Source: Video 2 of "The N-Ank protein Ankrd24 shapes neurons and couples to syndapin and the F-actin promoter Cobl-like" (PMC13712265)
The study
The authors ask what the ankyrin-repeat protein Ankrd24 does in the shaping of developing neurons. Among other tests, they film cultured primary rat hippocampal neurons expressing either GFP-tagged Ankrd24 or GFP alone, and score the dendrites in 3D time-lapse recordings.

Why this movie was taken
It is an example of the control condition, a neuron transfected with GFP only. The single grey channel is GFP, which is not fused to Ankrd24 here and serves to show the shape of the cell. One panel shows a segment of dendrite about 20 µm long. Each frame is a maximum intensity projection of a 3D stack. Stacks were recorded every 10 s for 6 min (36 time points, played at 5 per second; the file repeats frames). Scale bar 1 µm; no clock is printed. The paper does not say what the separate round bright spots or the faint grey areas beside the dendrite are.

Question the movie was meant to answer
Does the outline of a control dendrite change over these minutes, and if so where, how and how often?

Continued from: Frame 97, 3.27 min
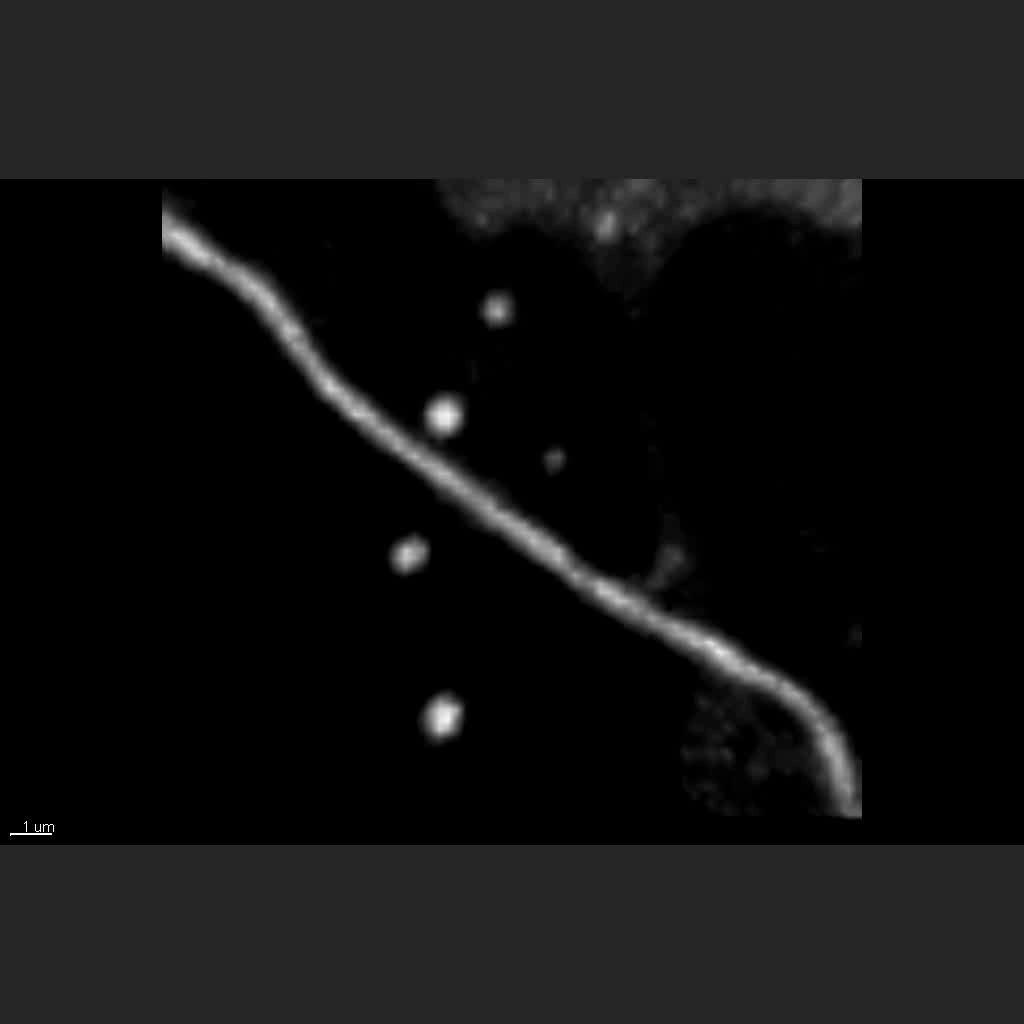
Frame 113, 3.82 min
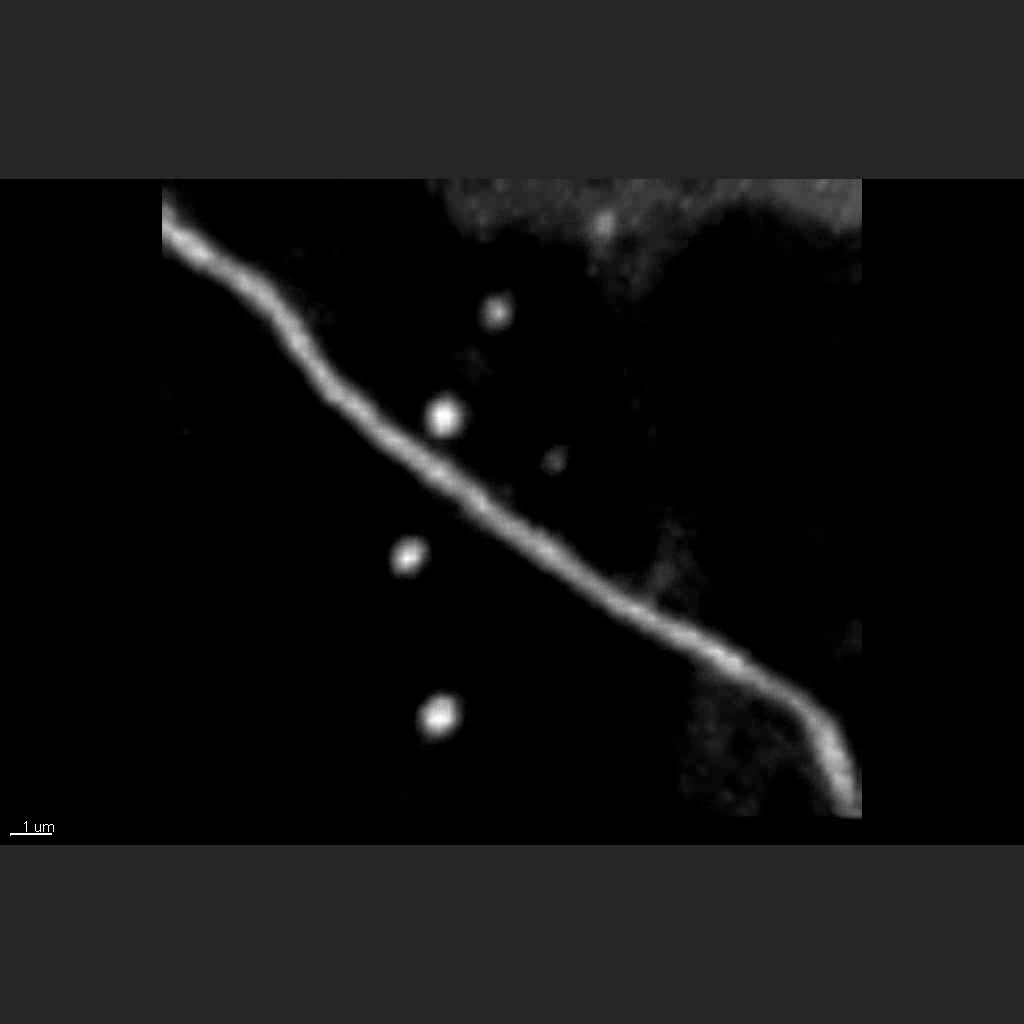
The filopodium stays in place but keeps redistributing its material, so its tip remodels while its foot holds. At first its small head loses definition: the process leans slightly toward the sharper bend, shortens to about 1.2 µm and loses nearly half of its signal. It then straightens, regains a brighter core and reaches about 1.6 µm, and shortens again to roughly 1.2 µm by the end. These modest changes suit actin turnover near balance, though tilting could contribute.

The faint material farther out, to about 2 µm from the shaft, is not a gain in reach by the filopodium. It holds its place and brightness while the filopodium's core comes and goes, and it lies where the dim strand was before. So the dim patch at the end is probably the filopodium shortened in front of, or against, the near end of this strand. The two might touch, but the projection cannot show whether they do.

The foot has not thickened, so the process still does not look like a branch. No second protrusion lasts elsewhere, and the shaft's slight changes at the sharper bend stay within its earlier fluctuations.

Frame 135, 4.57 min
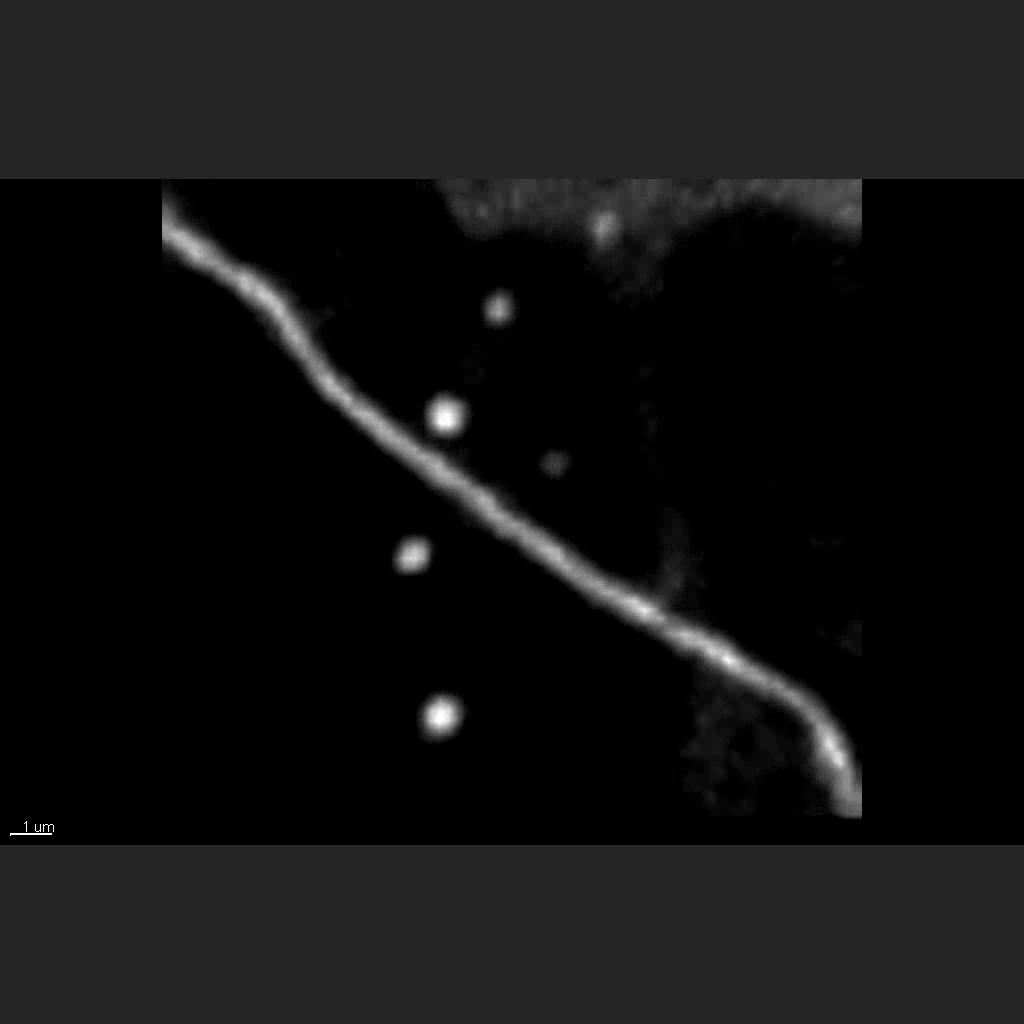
The filopodium stays short throughout, about 1.0 to 1.4 µm, and makes no clear new outgrowth. Its small head sharpens and fades, its signal falls to about half and then partly recovers, and it ends nearly upright with a foot slightly closer to the sharper bend, by about 0.2 µm. Actin assembly and loss probably stay near balance while the short bundle pivots, or a new bundle replaces it on almost the same foot; tilting could also contribute.

The process appears longer at the end because it now lines up with the dim strand beyond it, whose brightness has not changed over the interval. The strand runs on as a fine, straight line for several micrometres toward the pointed edge of the neighbouring grey area, always along the same path. That is too regular for random background. It could be a very thin extension of this dendrite or a process of the neighbour that ends here; GFP in this image cannot say which.

The filopodium remains much dimmer than the shaft, without a thickened base, so it still does not resemble a branch. Elsewhere the shaft starts no lasting protrusion.

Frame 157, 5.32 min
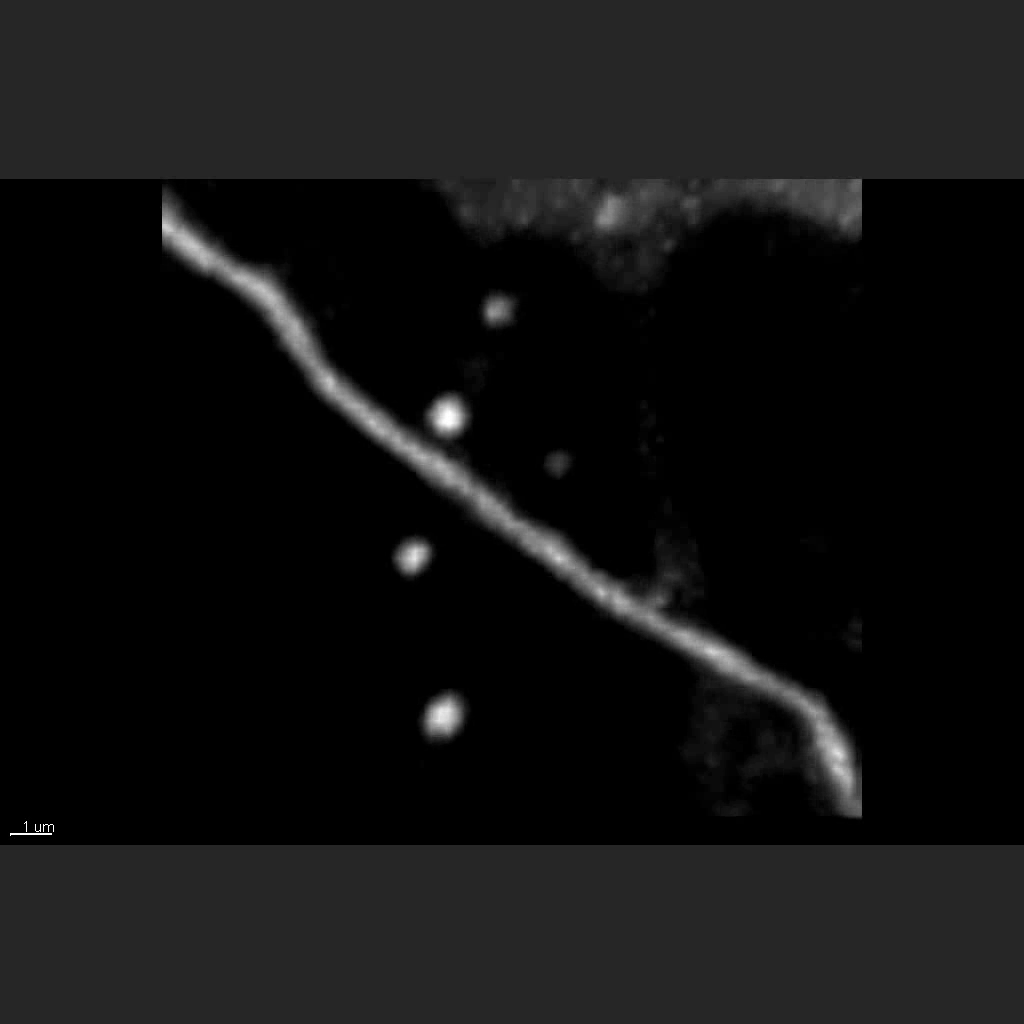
The filopodium keeps remodelling on its persistent foot, with one more short cycle. It first slants toward the sharper bend at about 1.3 µm, then shrinks to a dim stub of about 0.8 µm. Its foot then brightens, a slender process of roughly 1.5 µm reforms, and this shortens to about 1.1 µm, leaving a short, brighter foot beneath faint outer material. The foot is back near its earlier position, so a new bundle is not established.

Probably actin assembly restarts once more at the same cortical patch. The foot now holds more GFP than before, about half as much again on average, while the shaft keeps its brightness. Cytoplasm may therefore be gathering at the base, but the foot is still thin and much dimmer than the shaft, so this is not yet consolidation into a branch.

The outer material that looks like a fan is again the near end of the fixed strand, seen behind the shorter filopodium. The strand keeps its path while the filopodium swings, so it is a separate structure, and its far part grows clearer here. It may be a neighbour's fine process touching this site. The shaft starts no other lasting protrusion.

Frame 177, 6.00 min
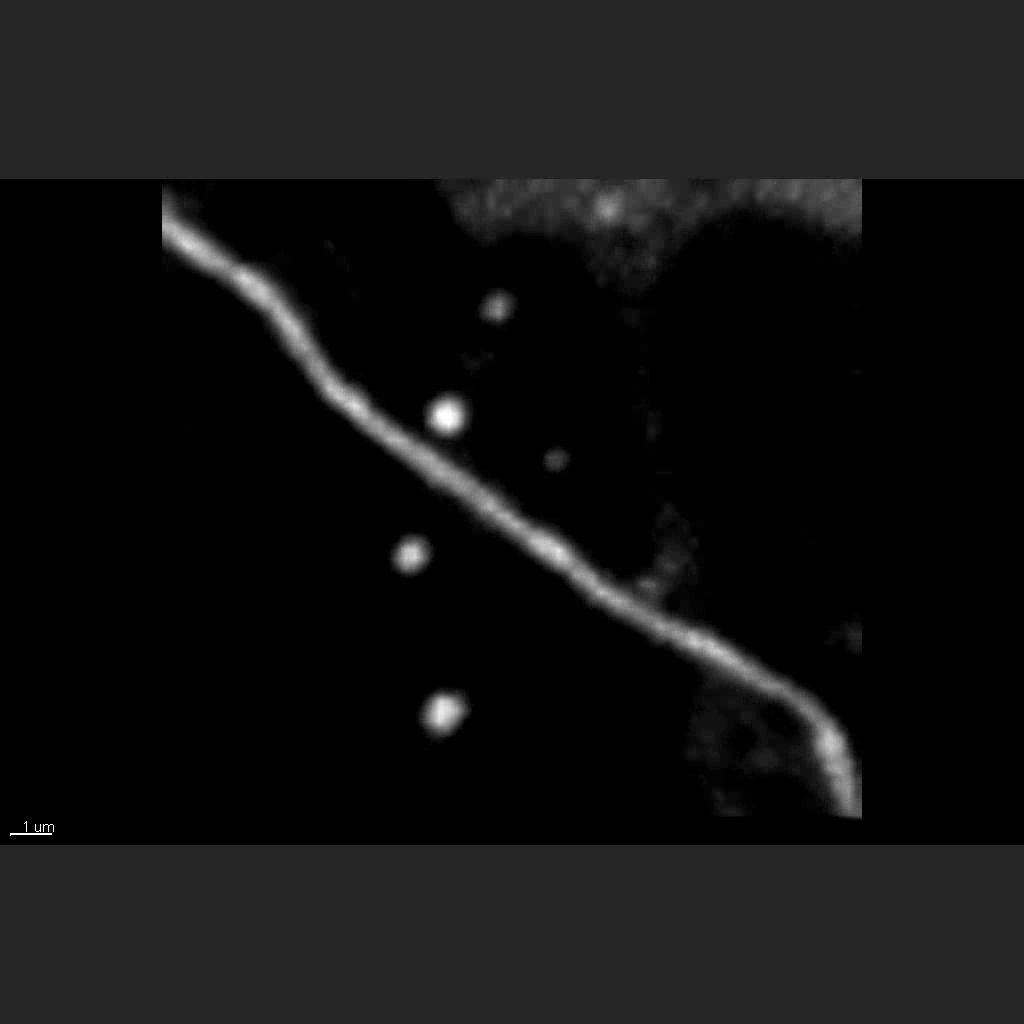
The filopodium ends the recording still present and still remodelling, with neither a final retraction nor a branch. It first fades to a dim stub of about 0.6 µm. A slender process of about 1.4 µm then re-forms on the same foot, and cytoplasm returns with it: its signal roughly triples. In the last images a bright bead sits at the foot while the outer part still reaches about 1.4 µm. Actin assembly has probably restarted at the lasting cortical site, and GFP-filled cytoplasm collects at its base. The bead could be a swelling, or cargo entering the process.

The faint strand beyond the tip is now clearest, a fine straight line to the pointed edge of the neighbouring area, on the same path as at the start. It may be a neighbour's process contacting this site, or a very thin extension of this dendrite.

Over six minutes on this clock, this control dendrite kept its shaft calibre nearly constant, apart from small fluctuating swellings, and made one detectable lasting protrusion along about 20 µm. That site switched repeatedly between extension and shortening without turning into a branch. So the baseline here is sparse, local, unproductive probing, though this is one segment, and very thin filopodia could be missed.

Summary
A control dendrite keeps a stable shaft, probably held by its microtubule core and actin-spectrin cortex, while it probes its surroundings by local actin assembly. Soluble GFP shows only the resulting shape. The shaft starts without a clear protrusion (0.00 min). By 0.34 min one filopodium stands between its middle and the sharper bend, reaching about 2.4 µm by 0.55 min. It shortens to a stub (1.09 min), pauses (1.50 min), thins to a dim thread (2.11 min) and regrows to about 2 µm (2.52 min). It then shortens gradually, regrows more steeply to 1.8 µm just before 3.27 min, and stays at 1.0 to 1.6 µm with little net change until 4.57 min. Two more short cycles follow, each reaching about 1.5 µm, and it ends about 1.4 µm long with a bright bead at its foot (6.00 min). The foot stays thin and within about half a micrometre, so no branch consolidates. Probably a remnant of cortical actin, or nucleators gathering again, lets outgrowth restart there. A separate faint strand, present before the filopodium, runs from this site toward a neighbouring grey area and becomes clearer with time.

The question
Yes, the outline changes, but almost only at one site. A single filopodium appears along about 20 µm of shaft and stays for the rest of the recording. After its first outgrowth it regrows clearly about four times, and the later outgrowths are shorter. It swings, thins and refills. The shaft itself shows only small, brief swellings and one fleeting bump.

The movie answers clearly where and how this segment changes: compare 0.00 with 1.09 and 2.52 min, then 2.11, 3.27 and 6.00 min. It answers how often only partly. One segment gives no reliable rate, tilting distorts projected length, and very thin filopodia may be invisible. Timing is also uncertain: the file holds 89 different images, where 6 min at 10 s gives 36. If each is a 10 s stack, the recording lasted about 15 min and every rate is 2.5 times slower than on this clock.

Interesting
1. Regrowth repeats from nearly one foot, so the cortex may keep a memory of the site. The repetition is fairly certain; the mechanism is a guess. In similar neurons, sites of repeated protrusion gathered Cobl-like and syndapin I before each attempt and lost them between (PMC8282341), so repeated recruitment is as likely as a lasting remnant. Imaging an actin probe with tagged Cobl would show which persists through shortening, and acute Arp2/3 or formin inhibition would test the need for each.

2. A faint, straight strand links the filopodium's site to the pointed edge of a neighbouring grey area. Its weak traces precede the filopodium (0.00 min), its path does not follow the filopodium's swings, and its far part brightens many times over while the shaft stays constant. Where the filopodium crosses its near end, the two look like a fan (2.52, 3.82, 5.32 min), so a membrane veil is not needed. That the strand is real is fairly certain; whose it is, and whether it touches the filopodium, is not. Dendritic filopodia of such neurons do contact one another (PMC3788765), so contact may mark the site. It may also be filling or moving into the imaged depth. A membrane label in this neuron and a second label in its neighbours would decide.

3. From about 4.6 min the foot holds more GFP than in the minutes before, while outgrowths stay short, and a bright bead forms there at the end. This could be cytoplasm gathering for consolidation, cargo, or one more fluctuation. Confidence is low. A longer recording with a microtubule-tip marker would show whether microtubules enter.

